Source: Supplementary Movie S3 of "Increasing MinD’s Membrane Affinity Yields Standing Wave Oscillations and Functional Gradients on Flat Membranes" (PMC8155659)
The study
The authors rebuild the E. coli Min system from purified proteins, without cells. MinD is an ATPase that binds lipid membrane through a C-terminal membrane targeting sequence; MinE activates its ATPase. They ask how changing MinD's membrane targeting sequence affects the patterns the proteins form.

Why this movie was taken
It tests the mutant MinD Ins3, whose targeting sequence is lengthened by three residues (AKI), with N-terminally tagged MinE (His-MinE) instead of the C-terminally tagged MinE-His used in other experiments. Confocal view of a flat supported lipid bilayer (DOPC/DOPG 70:30) under still buffer with 2.5 mM ATP. One panel, merged channels: green, MinD Ins3 (250 nM, 20% eGFP-labelled); red, MinE (1 µM, 10% Alexa647-labelled); overlap looks yellow to orange. The printed clock runs from 00:00 to 10:00 min over 301 frames, about 2 s apart. Scale bar 50 µm.

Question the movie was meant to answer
What pattern, if any, do MinD Ins3 and His-MinE form on a flat membrane, and how does it change over time?

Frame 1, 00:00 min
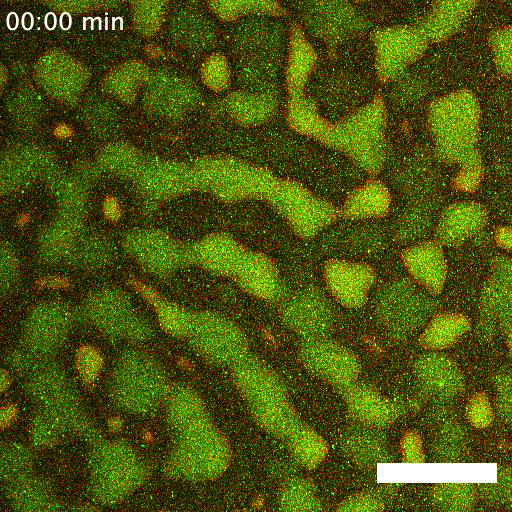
MinD and MinE already divide this membrane into protein-rich and protein-poor regions at clock zero, so the pattern formed before recording began. Normally, ATP-bound MinD dimerises, inserts its amphipathic targeting sequences into the bilayer and recruits more MinD. MinE binds this MinD, triggers ATP hydrolysis and sends MinD back to the buffer, where it must exchange nucleotide before rebinding. In earlier reconstitutions on flat bilayers, this cycle typically gave travelling waves. Three extra residues in Ins3 probably strengthen or prolong MinD's hold on the lipid, shifting the balance between attachment and MinE-driven release; the movie asks what pattern results when the MinE partner is tagged at its N-terminus.

The domains, roughly 10–25 µm wide, are rounded or drawn out into bands up to about 100 µm long, and they seem to be at different stages. Some are dim and MinD-dominated, as expected where MinD is accumulating ahead of MinE. Others are bright in both proteins, while the smallest spots and several tapered tips and rims are relatively MinE-rich, as expected where MinE is stripping off the last MinD. That suggests asynchronous local cycles of filling and emptying, but one frame cannot separate these from travelling waves or static patches.

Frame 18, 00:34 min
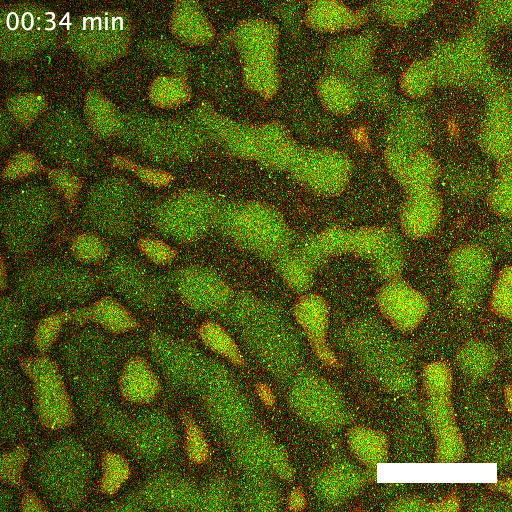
MinD and MinE are alternating between neighbouring patches of membrane, which rules out static domains and argues against sustained travelling waves. Established domains contract from their edges roughly in place. The long bands narrow, pinch into fragments by about 16–22 s and are largely gone by 34 s, while a triangular domain shrinks to a MinE-rich speck. Those rims and last remnants are relatively MinE-rich, supporting the earlier reading that MinE strips MinD inward from the boundary as its share of the remaining protein rises.

Meanwhile, MinD refills the gaps: broad, dim, MinD-dominated patches appear between the old bands within about 6–12 s, then brighten, sharpen and gain MinE. Released MinD probably exchanges nucleotide in the buffer and rebinds where MinE is now sparse, while lingering MinE may keep the dark margins around shrinking domains clear. Neighbours remain out of step, so this resembles a patchy, standing-wave-like oscillation. Bright domains empty in roughly half a minute, but a full period is not yet shown.

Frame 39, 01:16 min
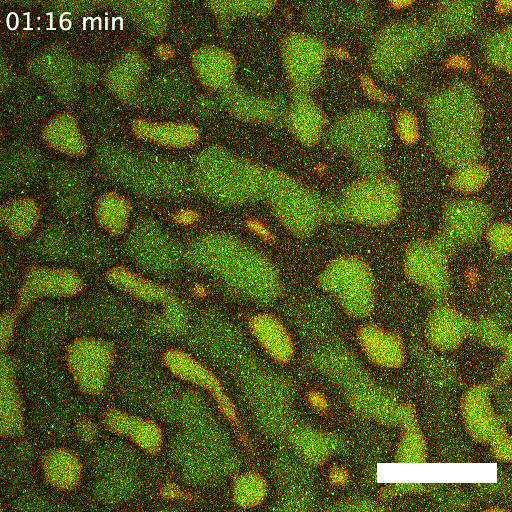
MinD and MinE have swapped places again: nearly every domain that was full at 00:34 has collapsed, and MinD now occupies the former gaps. The arch-shaped domain thins to a MinE-rich thread, breaks by about 00:56 and is gone by 01:08. MinD meanwhile builds up in its hollow, from a faint patch at 00:48 to a compact domain carrying both proteins.

Narrow stretches fail before wide lobes, as expected if MinE removes MinD from the edge inward; the arch's edges close at roughly 0.3 µm/s per side just before it breaks. MinE outlasts MinD at the arch's site by only several seconds, and by about 01:10 MinD there has begun a slow return. That order is compatible with lingering MinE delaying MinD, although much of the wait may be MinD's own gradual build-up.

The block is temporary: several sites that held only MinE-rich remnants at 00:34 carry fresh, dim MinD by 01:16. Membrane therefore becomes receptive again within about 40 s. A full cycle must be longer, because that dim MinD has still to brighten, gain MinE and collapse. New domains follow the available gaps rather than copying earlier outlines, so the oscillation is sustained but its pattern is irregular.

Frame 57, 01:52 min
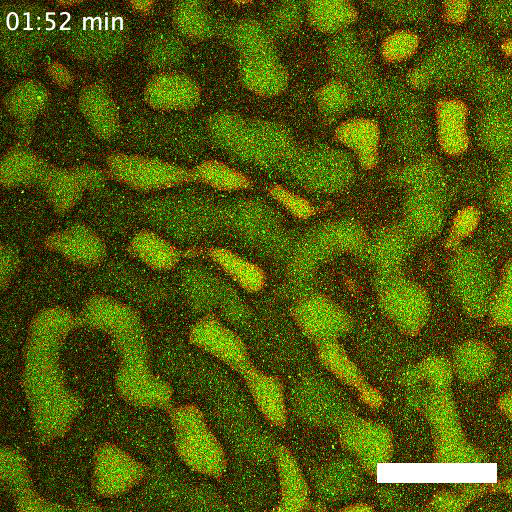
MinD and MinE advance by roughly two-fifths of a cycle, and the interval shows how a collapsing domain shapes its successor. A compact domain near the lower left shrinks to a MinE-rich speck by 01:40 and disappears, while MinD fills in around it as a broad horseshoe that stays separated by a dark margin. The same site last emptied at about 00:05, which gives a first full cycle of roughly 92 s. A second compact domain, right of centre, behaves alike, with a MinD arc forming beside it. MinE left on and near the shrinking domains probably suppresses MinD rebinding there, while MinD released and recharged in the buffer attaches just beyond. The hollow inside the horseshoe is still empty at 01:52, as expected for a refractory site.

The long central band runs through its whole sequence in place: dim and MinD-dominated at first, bright with both proteins by about 01:34, then narrowing with MinE-rich rims and splitting into three pieces by 01:52. Fresh MinD bands form on either side, so the alternation is sustained without obvious loss of strength.

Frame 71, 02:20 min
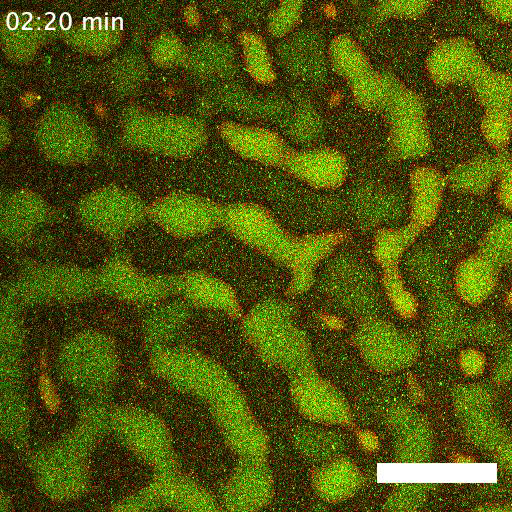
MinD and MinE advance by about another third of a cycle, and the horseshoe now shows how a site returns to its starting state. Its two arms separate, thin from both sides behind MinE-rich rims and break up, leaving one MinE-rich sliver by 02:20. The narrowing fits the earlier estimate of about 0.3 µm/s per side. Meanwhile, MinD re-enters the hollow, faintly by 02:06 and then as a rounded domain, roughly 25 s after the previous one vanished there. This supports a temporary refractory state, perhaps ending as residual MinE leaves, while MinD released from the arms may help supply the refill.

The same geometry recurs nearby: the triangular domain below shrinks away while a MinD arch grows around its empty site. Right of centre, the arc contracts to a MinE-edged Y as dim MinD fills its hollow. Former bands likewise give way to bands in the adjacent gaps, so each generation roughly inverts the last without preserving its exact outline.

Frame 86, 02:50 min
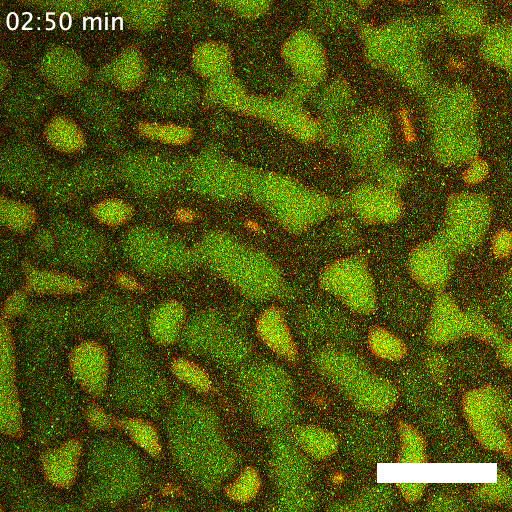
MinD and MinE advance by about another third of a cycle, and differences in timing along one row explain why neighbours stay out of step. At 02:20 the left lobes of the central row are still dim and MinD-dominated, while the middle lobes are already bright in both proteins. By 02:50 the middle lobes have separated and shrunk to MinE-rich specks, but the left lobes persist as ovals. Lobes that filled later therefore empty later, so collapse appears to progress along the row although each lobe contracts in place.

Loading overlaps unloading: dim MinD builds up between this row and the one above before either is gone, then joins into a long band. This fits MinD released nearby rebinding through the buffer, though the bulk pool could also supply it.

At lower left, the domain that refilled the horseshoe's hollow is still sizeable 70 s after the speck of 01:40, as a cycle of about 92 s requires.

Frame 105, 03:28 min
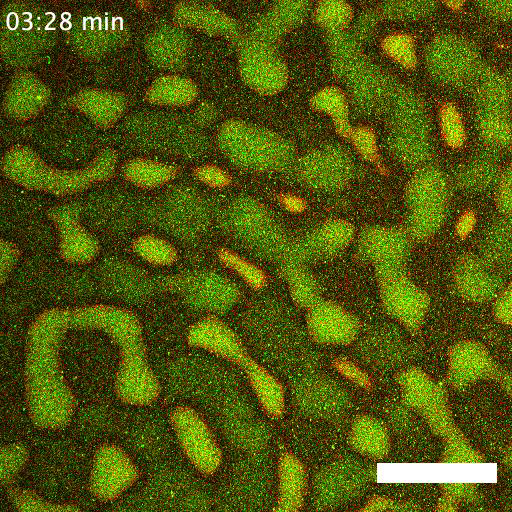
MinD and MinE complete a second full cycle at the lower-left hollow. The domain there shrinks to a MinE-rich speck at about 03:08, as it did near 01:40; MinD at the site falls 91 s after its previous fall, against 92 s for the first cycle. MinD starts rebuilding an arch around it by 02:56, while the inner domain is still emptying, and the arch gains MinE as the hollow clears. The arch resembles the 01:52 horseshoe but is not an exact copy, so a site can keep its rhythm while its outline drifts.

Timing also passes between generations. The new long band was brightest toward its right end at 02:50; that end is now a MinE-rich speck, while the left arc, filled later, persists. This repeats the previous row's left-side delay, probably because MinD can reload only once the neighbouring domain's MinE-rich surroundings become permissive.

Right of centre, the triangular domain disappears by 03:22, and MinD domains flank its dark, probably refractory site.

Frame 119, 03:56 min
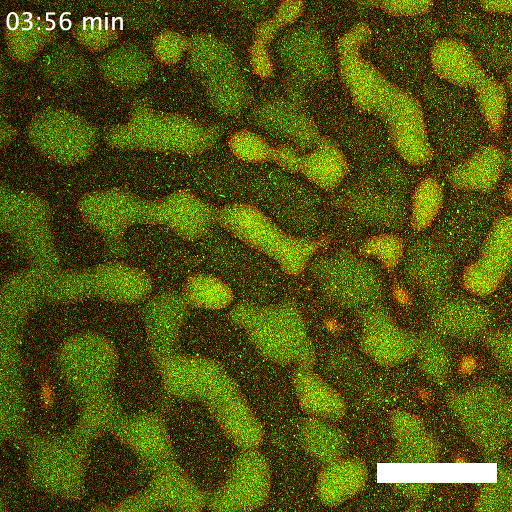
MinD and MinE advance by about another third of a cycle, and the arch at lower left shows again that width sets the order of collapse. Its narrow crown thins and breaks by about 03:42, the right arm is gone by 03:52, and the broader left arm lasts as a MinE-rich speck at 03:56. The horseshoe reached a comparable stage at about 02:20–02:24, giving an independent cycle of roughly 92–96 s, close to the hollow's own 91–92 s.

MinD returns to the hollow by about 03:38, some 30 s after the speck there, matching the earlier refractory delay. The new domain then joins MinD patches below into a dim network around recently emptied sites. MinD probably binds wherever residual MinE has fallen low enough, so loading tends to be connected, whereas MinE-driven erosion later cuts the connections into pieces.

In two central rows, the left lobes are still MinD-dominated while the right segments already have MinE-rich rims, so the left-side delay persists into another generation.

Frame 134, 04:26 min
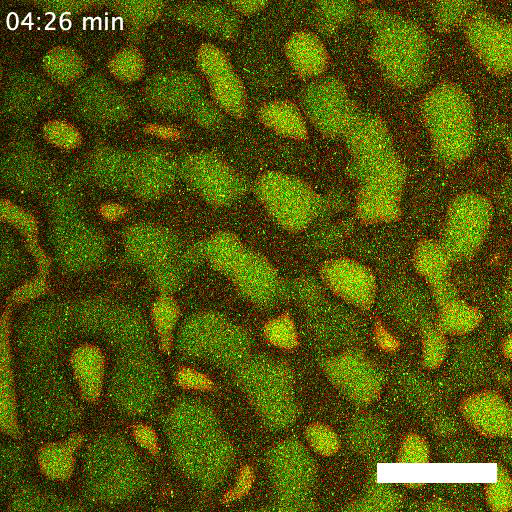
MinD and MinE advance by about another third of a cycle, and at upper right MinD reloads directionally beside a collapsing band. That band thins from both sides to a MinE-rich thread by about 04:16 and is gone by 04:26, fitting the earlier estimate of about 0.3 µm/s per side. MinD starts a new patch near its lower end by 04:06, then extends it up the flank and merges it with a second patch into a roughly parallel band. The lower end, filled first, now has the highest share of MinE, supporting the rule that early-loading membrane matures first. MinD probably binds in sequence as residual MinE clears, so an apparent advance need not mean that membrane-bound protein is moving.

At lower left, the connected MinD network thins at its junctions and separates by about 04:20, as expected if MinE-driven erosion cuts narrow links first. Dim MinD again forms an arch around the shrinking inner domain, about 85–90 s after the last arch began, so the rhythm holds.

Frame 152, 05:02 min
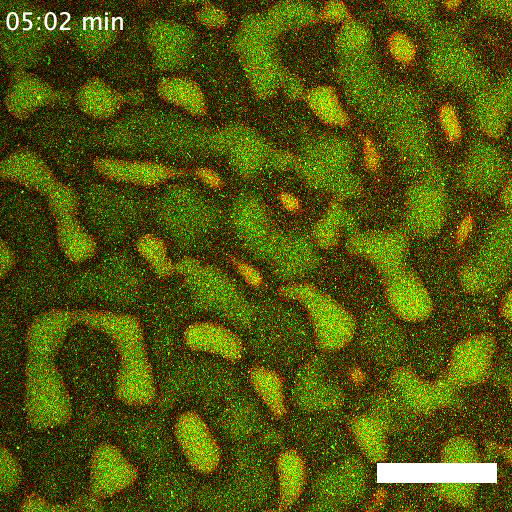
MinD and MinE advance by about two-fifths of a cycle, and the band at upper right tests the rule that early-loading membrane matures first. Its lower end, which MinD filled first, tapers behind a MinE-rich rim by about 04:44 and is reduced to a MinE-rich sliver at 05:02, while the later-filled upper part persists as an oval. The order of loading thus carries through to unloading here, although width could also contribute. Fresh MinD meanwhile builds dim domains on both flanks.

MinD also nearly encircles two shrinking domains, one near the top and one at the centre, always leaving a dark margin. The arch geometry is therefore not peculiar to lower left; it probably reflects local MinE inhibition around a collapsing site.

At lower left, the inner domain reaches its speck stage at about 04:40, roughly 92 s after 03:08, so the period is steady. Its hollow remains refractory at 05:02, while the surrounding arch has gained MinE and its crown is narrowing first.

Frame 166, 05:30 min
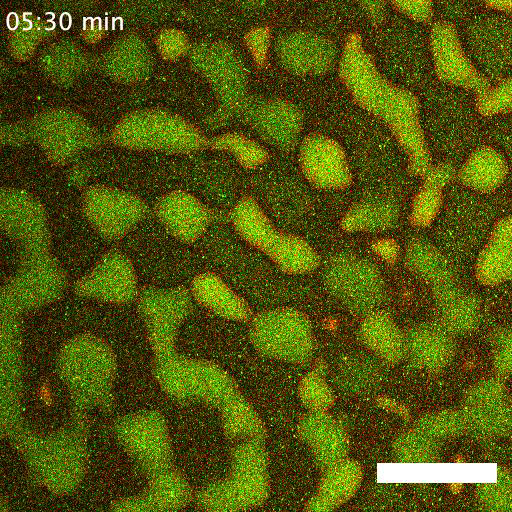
MinD and MinE advance by about another third of a cycle, and below the centre MinD shows how a connected band is built from the membrane left between collapsing domains. Three compact domains there shrink to MinE-rich streaks and vanish between about 05:12 and 05:26. Meanwhile, diffuse MinD between them thickens into patches, then joins by about 05:20 into a winding band that skirts the emptied sites. A faint MinE-dominated haze outlasts MinD at these sites for only a few seconds, so residual MinE could account for the first part of the block to rebinding.

The long band at upper right narrows while it is still brightening and gaining MinE. MinE-driven removal at the edges therefore probably begins while MinD is still accumulating inside, so filling and emptying overlap within one domain.

At lower left, the arch loses its crown by about 05:12, then its right arm, leaving a MinE-rich speck of the left arm at 05:30, about 94 s after the same stage at 03:56. MinD re-enters the hollow by about 05:12, so the rhythm and refractory delay remain steady.

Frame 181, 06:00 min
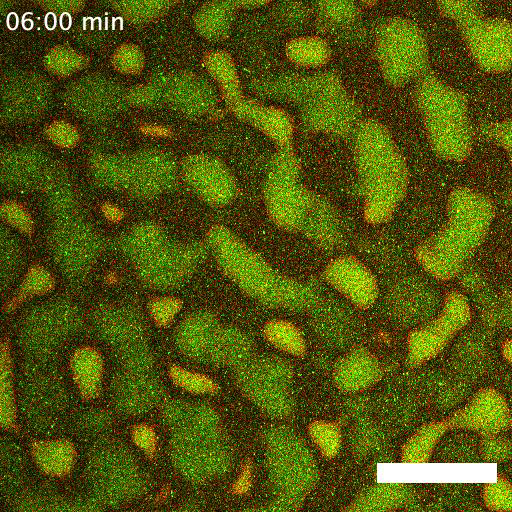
MinD and MinE advance by about another third of a cycle, and the long upper-right band shows removal and reloading running side by side. Its tapered lower end breaks off by about 05:40, and the rest narrows to a MinE-rich sliver by 05:50 and is gone by 05:56, again fitting roughly 0.3 µm/s per side. MinD already thickens on both flanks while the band is bright, giving two separate domains with a dark strip between them. On the near flank, the patch present at 05:30 grows upward by joining diffuse MinD, and its first-loaded lower tip is richest in MinE by 06:00, as the loading-order rule predicts.

A compact domain beside it shrinks to a speck by 05:50, leaving a hollow that MinD borders but does not enter, presumably because residual MinE blocks rebinding.

At lower left, dim MinD again arches around the shrinking inner domain, about 90 s after the arch of 04:26.

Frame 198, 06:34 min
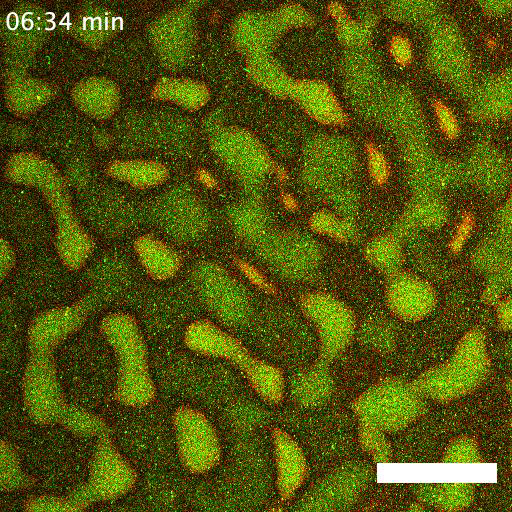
MinD and MinE advance by about another third of a cycle, and right of centre the refractory delay shows up directly. A site that held only a faint MinE-rich speck at 06:00 carries dim MinD again by about 06:28. The larger hollow above it, bordered but empty at 06:00, also refills by 06:34. The dumbbell domain beside the speck breaks at its waist by 06:12 and is only a faint haze by 06:16; its site is still dark at 06:34. Recovery thus seems to depend on time since local emptying, as expected if residual MinE must leave before MinD can rebind, or if MinD simply rebuilds slowly from a low start. Meanwhile MinD on the dumbbell's flank condenses from a faint patch into a round domain that gains MinE.

The long central band supports the loading-order rule: its upper end, fuller at 06:00, thins to a MinE-rich sliver, while the later-filled lower end hooks around an emptied site and persists.

At lower left, the inner domain reaches its speck stage near 06:12, 92–94 s after the previous one. The surrounding arch forms as two unjoined arms this time, so rhythm is again steadier than shape.

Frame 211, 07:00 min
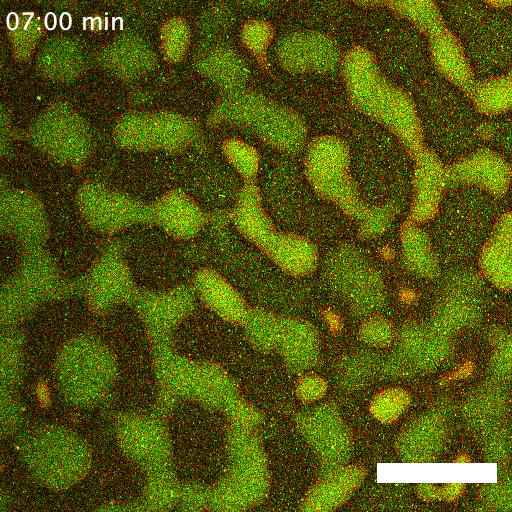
MinD and MinE advance by a little over a quarter of a cycle, and below and left of centre MinD builds a network whose holes are the sites just vacated. A bar, a dumbbell and an oval domain shrink to MinE-rich remnants and disappear between about 06:50 and 06:58. Diffuse MinD between them thickens before they are gone, then joins into connected strands while their sites stay empty. This is compatible with residual MinE blocking rebinding there. The oval closes faster as it shrinks, losing about half its width by 06:48 and the rest within 8 s, perhaps because MinE at the rim faces ever less MinD inside.

At lower left, MinD returns to the hollow by about 06:45, roughly 30 s after its speck stage, and forms a round domain ringed by the emptied arms. The left arm's MinE-rich speck recurs 90 s after 05:30.

At upper right, a broad, dim MinD band gains MinE, brightens and narrows, again showing removal at the edges beginning during loading.

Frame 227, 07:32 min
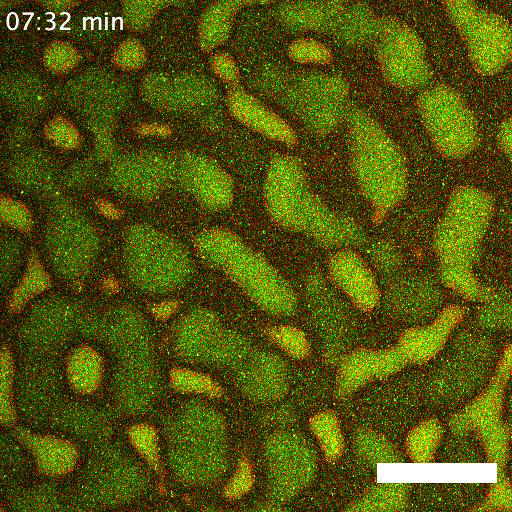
MinD and MinE advance by about another third of a cycle, and right of centre one late-loading lobe is carried into the next generation. The branched band there is cut at its narrow waists by about 07:10, and its pieces shrink behind MinE-rich rims and are gone by 07:32. The comma-shaped domain beside it breaks at its tail, and its head shrinks to a speck by 07:26, but the dim MinD lobe at the tail's end survives. MinD filling the hollow between them joins this lobe by about 07:16. The lobe then narrows to a MinE-rich tip of the new domain, so the loading-order rule holds even within a domain of mixed age.

The network below and left of centre inverts: MinD fills its holes faintly by about 07:16, some 20–25 s after they emptied, while MinE-driven erosion severs the strands and leaves remnants, several at former junctions.

At lower left, MinD again arches around the shrinking inner domain, about 92 s after 06:00, this time as a joined arch.

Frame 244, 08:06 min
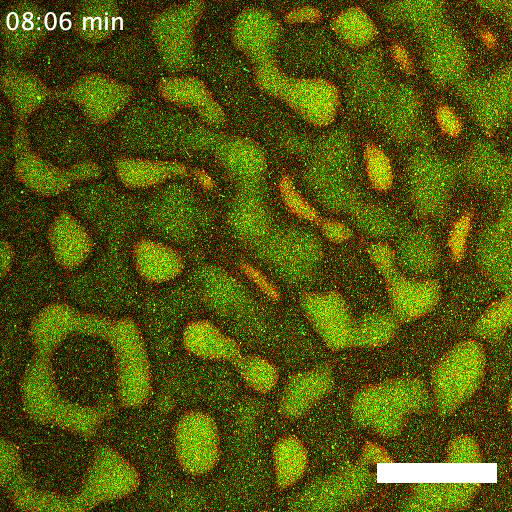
MinD and MinE advance by nearly two-fifths of a cycle, and at lower left the surrounding MinD domain now nearly closes into a ring. The inner domain shrinks to a MinE-rich speck near 07:48, about 94 s after the previous one, and is gone by 07:54. The dim MinD around it brightens and gains MinE while the hollow stays empty. A second hollow near the upper left is similarly encircled, though its MinD wall is broken. Arch, horseshoe, paired arms and ring are therefore probably variants of one response: MinD loads around a MinE-inhibited site, and local history decides which segments join.

Below right of centre, MinE-driven erosion cuts the diagonal band at its waist by 07:44 and clears it by 08:00. MinD meanwhile loads a late, dim bridge between older lobes, giving a U around another vacated site.

The long central rod loses about half its width by 08:00, then narrows abruptly to a MinE-rich thread by 08:06. This supports accelerating closure, so about 0.3 µm/s per side describes the late phase rather than the whole collapse.

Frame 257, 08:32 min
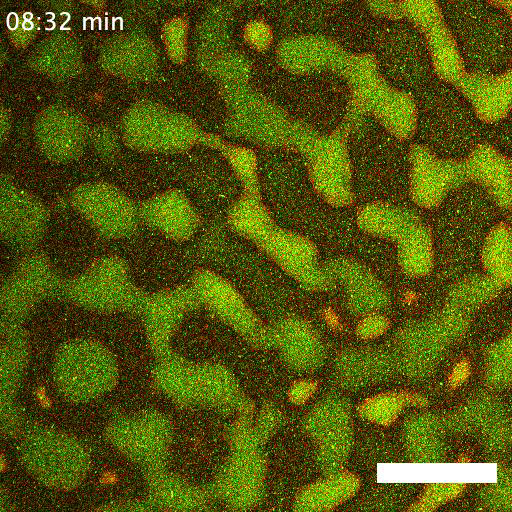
MinD and MinE advance by a little over a quarter of a cycle, and at lower left the ring gives way to a disc in its own hollow. MinE-driven removal cuts the ring into arms; the right arm thins to a MinE-rich sliver by 08:24, then a brief MinE haze. MinD returns across nearly the whole hollow by 08:20, about 30 s after its speck stage. The disc then brightens while staying about 27 µm across, behind a dark margin, which favours rebinding from the buffer over spread along the membrane from the ring. The hollow at upper left refills similarly. The left arm's MinE-rich speck recurs 92 s after 07:00.

Below right of centre, the U's late-loaded bridge persists as an oval at 08:32, while the older, wider lobes are reduced to MinE-rich specks. Loading order therefore outweighed width here.

The oval domain below and left of centre narrows slowly to 08:20, then vanishes within about 12 s, again supporting accelerating closure, while MinD forms curved strands around its site.

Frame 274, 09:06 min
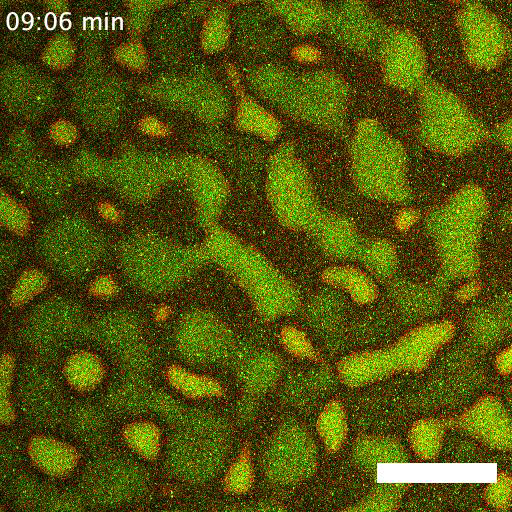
MinD and MinE advance by nearly two-fifths of a cycle, and the upper right separates two ways MinD could reload. At 08:32 a late-loaded bridge joins two older bands. It detaches by 08:44 and survives while the bands shrink to MinE-rich remnants, then becomes the tip of a new domain, like the lobe carried over at 07:32. Yet MinD brightens across the rest of that domain almost at once between 08:44 and 08:54, which favours widespread rebinding from the buffer over spread from the surviving lobe.

At lower left, the disc shrinks evenly about its centre from about 27 to 16 µm while gaining MinE, or roughly 0.16 µm/s per side. This supports slow early narrowing before fast closure. Dim MinD surrounds it again, about 94 s after 07:32.

The network beside it fails at its strands: by 09:00 MinE-rich remnants persist at former junctions, while MinD has refilled the enclosed hole.

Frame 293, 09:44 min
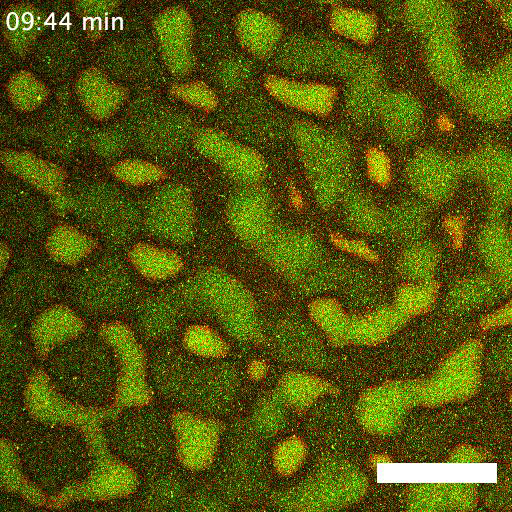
MinD and MinE advance by about two-fifths of a cycle, and below right of centre one collapsing bar is replaced by two MinD bands along its flanks. The bar narrows from about 15 to 5 µm by 09:24, roughly 0.3 µm/s per side, becoming a MinE-rich thread that is gone by 09:32. MinD already thickens on both flanks while the bar persists, then brightens into a U above and a lobed band below. Their facing edges keep a dark strip along the bar's former length, still empty at 09:44, so the block follows the outline of the vanished domain, probably through residual MinE at first.

At lower left, the disc reaches its speck stage near 09:20, about 92 s after 07:48. MinD closes a full ring around it by 09:32 and nearly encircles a second vacated site below, so one strand serves as a wall for both. By 09:44 the first ring has opened at its crown and narrow left side, with MinE-rich edges, while both hollows remain empty. The cycle shows no obvious weakening.

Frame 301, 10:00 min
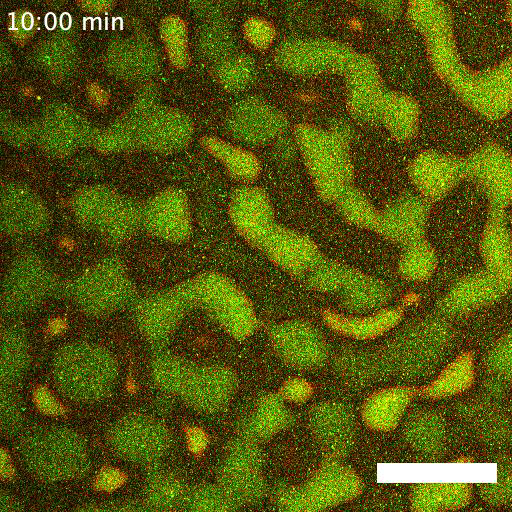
MinD and MinE end the recording still oscillating, and at lower left the ring gives way to a disc again. The ring's right arm thins to a MinE-rich sliver by 09:58, while MinD refills the hollow by about 09:50, some 30 s after its speck stage. The second hollow refills as the wall they share breaks up.

Nearby, an oval domain shrinks to a faint MinE haze at 10:00. MinD below it brightens broadly into a band between 09:46 and 09:54, again favouring rebinding from the buffer. The U's late-loaded upper lobe detaches and joins the new band above, while the older part thins to a MinE-edged crescent.

Over ten minutes, MinD Ins3 and His-MinE therefore sustain a standing-wave-like oscillation of about 92 s, steady in rhythm but drifting in outline. Residual MinE as the refractory agent remains inferred: at vacated sites visible MinE is gone within about 10 s of MinD, after which MinD climbs gradually and is plainly visible only some 20 s later. Without comparison proteins this movie cannot separate the effect of Ins3 from that of the tag.

